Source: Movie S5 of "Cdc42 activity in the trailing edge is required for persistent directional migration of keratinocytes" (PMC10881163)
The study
The authors use live TIRF microscopy of cultured normal human epidermal keratinocytes (NHEK) to ask where and when Rho GTPases are active during cell migration, and how they relate to the actin and myosin cytoskeleton. Cells are plated on fibronectin-coated glass; for migration they are stimulated with EGF for 1 h before imaging.

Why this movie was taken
It belongs to a set comparing the Cdc42 activity signal with proteins that act downstream of Cdc42. One cell co-expresses two markers, shown side by side. Left: mCherry-WASP-GBD, a translocation sensor that binds active Cdc42, in false colour (dark purple low, yellow-white high). Right: full-length GFP-N-WASP, a Cdc42 effector that promotes actin nucleation, in greyscale. TIRF shows signal close to the glass. No drug or siRNA treatment is stated for this movie. 3 frames per min, 49 frames; the printed clock (min:sec) runs from 00:00 to 16:00. Scale bar 10 µm.

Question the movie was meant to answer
How are the Cdc42 activity signal and N-WASP distributed in a migrating keratinocyte over time, and how do the two distributions compare?

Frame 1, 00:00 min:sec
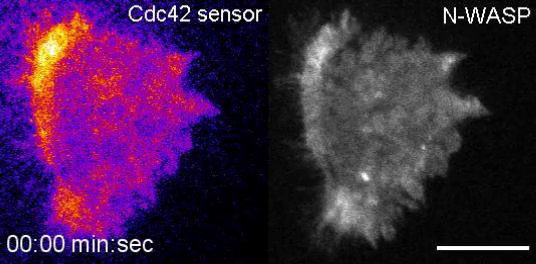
A migrating keratinocyte turns actin assembly on locally through Cdc42, a membrane-anchored GTPase that is active while bound to GTP. From other work, Cdc42-GTP, together with PIP2, opens autoinhibited N-WASP, which then drives Arp2/3 to nucleate branched actin. The WASP-GBD sensor gathers where active Cdc42 is available, whereas full-length N-WASP also answers to lipids and adaptor proteins, so its location shows recruitment rather than proven activation. The movie asks whether the two share the same zones as this EGF-stimulated cell moves.

The cell is already polarised. Active Cdc42 is concentrated in a crescent along one long side, strongest toward one end, with a weaker patch at the other end. N-WASP occupies the same crescent and patch, but more evenly. It is also enriched in two pointed projections on the opposite, ragged margin, where the sensor is only modestly raised, and in a few small puncta, possibly endocytic sites or vesicles. The brightest punctum lies over slightly raised sensor signal, whereas a dimmer one nearer the ragged margin has none.

One frame cannot show which side leads. Faint N-WASP-bearing fibres outside the crescent could be filopodia or retraction fibres, so the Cdc42-rich side may be front or rear. Closer membrane contact could also raise both TIRF signals there.

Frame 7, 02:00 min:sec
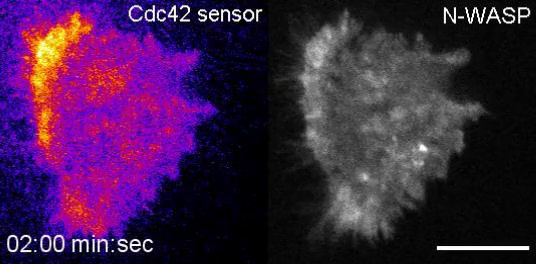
The keratinocyte holds its polarity: Cdc42 stays active along the same long side, although that margin hardly moves in two minutes. Because Cdc42 cycles between GTP and GDP, a stable crescent probably reflects continued local activation. Within it, strong sensor signal extends further along the edge toward the far end, a change N-WASP does not clearly follow, consistent with additional recruitment cues. In the separate end patch, both signals weaken slightly together.

On the ragged side, both signals flare in one pointed projection at about 00:20 and then fall, as it narrows to a thin neck with a knob. Its tip stays almost fixed while the membrane between it and the next projection withdraws by just over 1 µm, as if the tip were anchored by an adhesion. The next projection gains a brief N-WASP streak on its edge at about 00:40-01:00 without a sensor counterpart. Elsewhere on this side small lobes creep outward, so the withdrawal is local and does not show which side leads.

Two N-WASP puncta persist almost in place, one brightening. Weak sensor signal lies over the other, and over the brightening one by 01:40-02:00, though bleed-through from GFP is possible. Their persistence suggests local assemblies, possibly endocytic, rather than rapidly travelling vesicles.

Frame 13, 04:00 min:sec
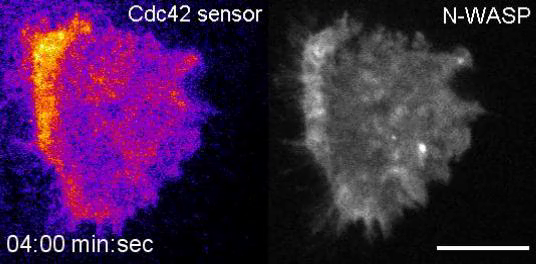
The keratinocyte begins to draw in its tapering end while its ragged side creeps outward, at almost constant footprint. Active Cdc42 tightens against the membrane as this happens: the weaker end patch, previously broad, becomes a rim-hugging band that now nearly joins the crescent. N-WASP follows, staying banded along the crescent while its broad signal at that end fades toward a rim. The membrane between the spikes there withdraws by about 1-1.5 µm, so the spikes are more likely retraction fibres than filopodia.

On the ragged side, the narrow neck broadens and nearby margin creeps outward by about a micrometre. Both signals return to the projection from about 03:00, with an N-WASP spot at its tip by 04:00. Renewed local Cdc42 activity may support protrusion there, though added membrane contact could contribute. The crescent's edge itself barely moves. Withdrawal at the tapering end with extension on the ragged side tentatively points to the ragged side as the front, but the net shift is still small.

One N-WASP punctum persists and brightens. The other dims at 02:40, recovers at 03:00-03:20 and is then largely lost, so these assemblies have different lifetimes.

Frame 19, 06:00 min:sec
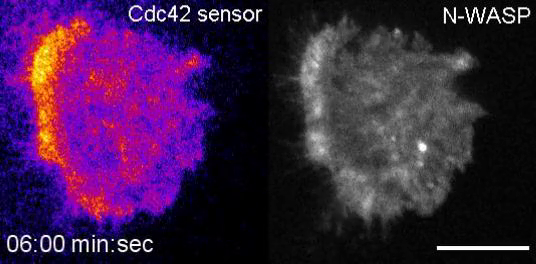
The keratinocyte advances where Cdc42 activity is comparatively low and withdraws at its tapering end, so it is translocating rather than spreading. Part of the ragged margin, toward the spiky end, advances by roughly 2 µm, mostly after 04:40, and its separate lobes merge into a smoother edge. Over the same two minutes the spiky end draws in by roughly 0.5-1 µm and its spikes shorten and fade, the adherent area changes by only 1-2%, and the cell's centre moves about 0.4-0.5 µm toward the ragged side.

Only a modest, passing patch of sensor marks the advancing lobe, and N-WASP forms streaks there rather than a strong band. Protrusion here therefore does not need a Cdc42 zone as strong as the crescent; Rac-driven Arp2/3 activity is one possible alternative, though membrane settling onto the glass could also contribute.

The crescent persists and its lower border bows outward by perhaps 0.2-0.3 µm. Both signals strengthen at its end nearest the weaker patch, and by 06:00 the sensor runs almost continuously onto that rim, supporting shared recruitment. The bright N-WASP punctum stays put with weak sensor signal over it, which could be local Cdc42 activity or bleed-through from GFP.

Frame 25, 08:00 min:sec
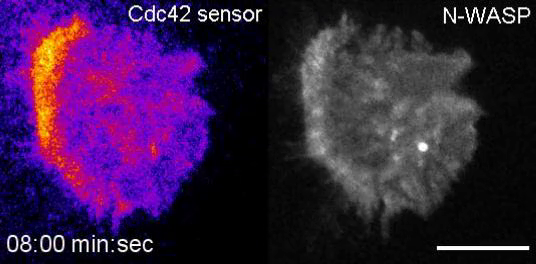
The keratinocyte consolidates its Cdc42 zone into one smooth band while activity at the tapering spiky end weakens and that end keeps drawing in. At the junction between crescent and end patch, active Cdc42 forms a local focus at about 07:00-07:20; N-WASP rises there too, most clearly at 07:20. The step in the outline disappears mainly because the margin on its spiky-end side withdraws by about 1 µm, while the membrane at the step itself advances by only about 0.2 µm. The co-recruitment therefore accompanies rounding of the edge more than clear protrusion. Farther along, the sensor fades from the rim and membrane draws in between the spikes, leaving a longer N-WASP-bearing strand that is more likely a retraction fibre.

On the opposite side, the lobe rounds out slightly beside its pointed tip without a Cdc42 band. N-WASP outlines its upper border from about 07:00, possibly a membrane fold or ruffle. The main crescent scarcely moves.

The bright N-WASP punctum stays fixed, and the sensor spot over it becomes more distinct by 07:00-08:00. Active Cdc42 may act at this assembly, though bleed-through from such a bright GFP spot is possible.

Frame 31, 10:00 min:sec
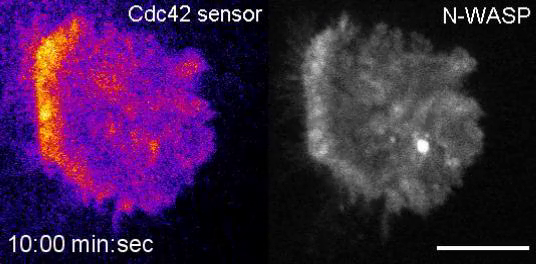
The keratinocyte keeps shifting away from its Cdc42 crescent. The crescent's own outer border holds, but the adjoining rim toward the spiky end withdraws by about 1-2 µm, leaving its strand thinner with the tip almost fixed. The ragged side meanwhile advances by roughly half a micrometre. The stationary N-WASP punctum argues against stage drift. Fine N-WASP-bearing fibres beyond the crescent now fit retraction fibres better than filopodia, so the Cdc42-rich side is probably the rear and the ragged side the front.

N-WASP retracts together with active Cdc42 at the withdrawing rim, so their shared zone does not simply mark protrusion. Actin assembly might instead maintain rear membrane or adhesion there, though this movie does not test that. The ragged projection gains both signals at about 09:20-09:40, showing smaller, transient co-recruitment where membrane extends.

The N-WASP punctum enlarges from about 08:40, and the sensor spot over it strengthens from 09:20 to 10:00. The two could be assembling together, but this order is also what bleed-through from a brighter GFP spot could give.

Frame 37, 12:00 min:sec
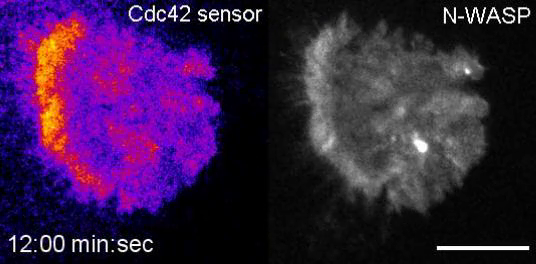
The keratinocyte keeps moving slowly away from its Cdc42 crescent, and now the crescent itself begins to give way. Its half nearest the spiky end withdraws by about 0.5-1 µm while the other end holds. The ragged projection extends by about 1 µm and the lobe beside it by about half that. At the spiky end, active Cdc42 peaks briefly at the rim around 10:20 and then fades, and the strand thins and dims until only a faint N-WASP trace remains by 12:00, its tip still in place. The strand therefore stays attached while losing cytoplasm, as a retraction fibre would. This supports the crescent side as the rear.

Within the crescent, active Cdc42 becomes more even along the edge. N-WASP matches it as a broad band continuing toward the spiky end, so their coupling persists without local protrusion.

A compact N-WASP spot appears in the projection from 11:20 within a modest sensor patch, but without a matching sensor peak. At the old punctum N-WASP stays bright and elongates by 12:00. Its sensor spot is strong around 11:00-11:20 and weaker at 12:00, but it fluctuates from frame to frame, and N-WASP is saturated there, so bleed-through remains unresolved.

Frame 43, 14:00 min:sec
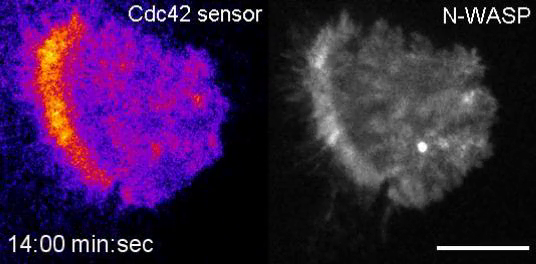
The keratinocyte is now pulling in its Cdc42-rich side while its opposite side advances, which is the clearest sign yet that the crescent marks the rear. The crescent's half nearest the former spiky end withdraws by about 1-1.5 µm, whereas its other end barely moves. Thin N-WASP-bearing strands remain outside the withdrawing border, as expected of retraction fibres. Active Cdc42 and N-WASP move inward together, and N-WASP brightens in the withdrawing half, most clearly at 14:00, so their shared zone travels with the retracting membrane. Cdc42 can also act through MRCK kinases, which promote myosin light-chain phosphorylation in other systems (PMC3940853). Whether the zone helps retraction or merely coexists with contractility cannot be told without myosin.

At the front, the lobe advances by just under 1 µm and the cleft beside the projection largely fills in. The projection's N-WASP spot fades, while a small focus of both signals recurs in the lobe near the closing cleft, with N-WASP strongest at about 12:40 and both raised at 14:00, too local to resemble the rear band.

The old punctum shrinks in N-WASP by 13:40-14:00, and its sensor spot flickers without a clear trend.

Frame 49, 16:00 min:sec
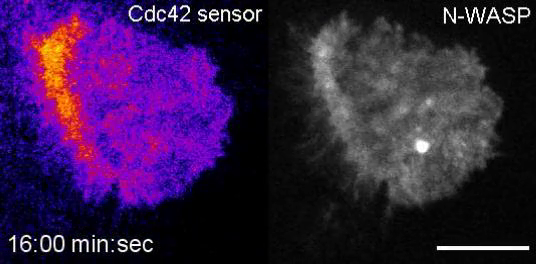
The keratinocyte continues to move away from its Cdc42 crescent, supporting that side as the rear. The crescent's half nearest the former spiky end shifts inward by about 1-2 µm, and the band straightens because its other end stays nearly fixed. The central front advances by about half a micrometre without a sustained Cdc42 band, and its small focus of both signals flickers until about 15:40 and is gone at 16:00. Withdrawal outpaces advance, so the cell's footprint shrinks slightly.

The rear zone also contracts along its length. Active Cdc42 fades in the withdrawing half beside the cleft, becoming patchy from about 14:20, while the rest of the crescent stays strong. N-WASP there loses its band and blends into the cell body, so both proteins are now concentrated at the end that holds. A ragged fringe bearing fine N-WASP strands remains outside, probably retraction fibres. Their joint decline fits Cdc42-dependent N-WASP retention, although lost membrane contact could dim both.

Sensor signal at the old punctum peaks near 15:20-15:40 and is weak by 16:00, although N-WASP remains bright and has enlarged again; saturation keeps bleed-through unresolved.

Overall, both proteins share a persistent, retracting rear zone, but N-WASP also occupies sites without comparable Cdc42 signal.

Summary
Cdc42-GTP at the membrane can recruit and, with PIP2, open N-WASP, which then drives Arp2/3 to nucleate actin (known from other work). In this keratinocyte, active Cdc42 and N-WASP shared a crescent along one long side from 00:00, with a weaker patch near its end. From 02:00 to 08:00 the patch narrowed against the rim and joined the crescent as one band, while the tapering end beside it withdrew. The opposite, ragged margin advanced, by about 2 µm in one lobe between 04:40 and 06:00, with only modest Cdc42 signal. The adherent area stayed within a few per cent until the last minutes while the cell's centre moved about 3 µm away from the crescent in 16 minutes, so the cell was translocating from early on rather than spreading. From about 10:00 the crescent's own half nearest the former spiky end withdrew by about 3 µm, leaving N-WASP-bearing strands that are probably retraction fibres, while its other end stayed nearly fixed. Both signals moved inward with the membrane, and after 14:20 both declined beside the cleft. The crescent therefore most likely marks the rear.

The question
The movie answers this partly. Distribution is clear: active Cdc42 is concentrated in a persistent band along one side, and N-WASP is enriched in the same band at 00:00, 04:00, 08:00, 12:00 and 16:00. The two reorganise together, joining the end patch by 08:00 and moving inward by 16:00. The match is incomplete. N-WASP is less concentrated in the band than the sensor is. It also occupies projections (00:00, 12:00) and a bright punctum that persists for the whole movie, with weaker or inconstant sensor signal. GFP bleed-through cannot explain the shared band: the punctum has several times the crescent's N-WASP excess but less sensor excess. That this side is the rear is suggested from 02:00-06:00 and well supported after 10:00; in a companion MRCKbeta movie the Cdc42-rich side also trails. Sensor signal in the cell body falls by about a fifth during the movie while N-WASP holds, probably through bleaching, so slow overall sensor fading should not be read as lost activity. One cell, no membrane control and no perturbation in this movie leave causality and N-WASP activation untested.

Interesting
1. The margin away from the Cdc42 band advances without a sustained band of its own. Protrusion may rely on Rac, or on brief Cdc42 pulses below detection. I am fairly sure of the pattern and unsure of the cause. Rac and Cdc42 sensors imaged with a membrane marker, plus acute inhibition of each GTPase, would test it.

2. One small N-WASP punctum brightens and enlarges yet stays nearly fixed for 16 minutes. It could be a long-lived endocytic or adhesion-linked actin site, or an overexpression aggregate. Its persistence is certain, its identity is not. Its fluctuating sensor spot, weak from about 01:40 and strongest near 10:00-11:20, may be bleed-through. Clathrin, Arp2/3 or cortactin markers, endogenous tagging, FRAP and a GFP-only control would help.

3. The rear zone shortens from its withdrawing end, with both signals fading together, while the other end holds. Cdc42-dependent N-WASP retention may stabilise rear membrane or adhesions until release, or Cdc42 may act there on contractility through MRCK kinases (PMC3940853). I hold both weakly, since lost contact would dim both signals. Paxillin and myosin imaging, with local optogenetic control of Cdc42, could separate these.

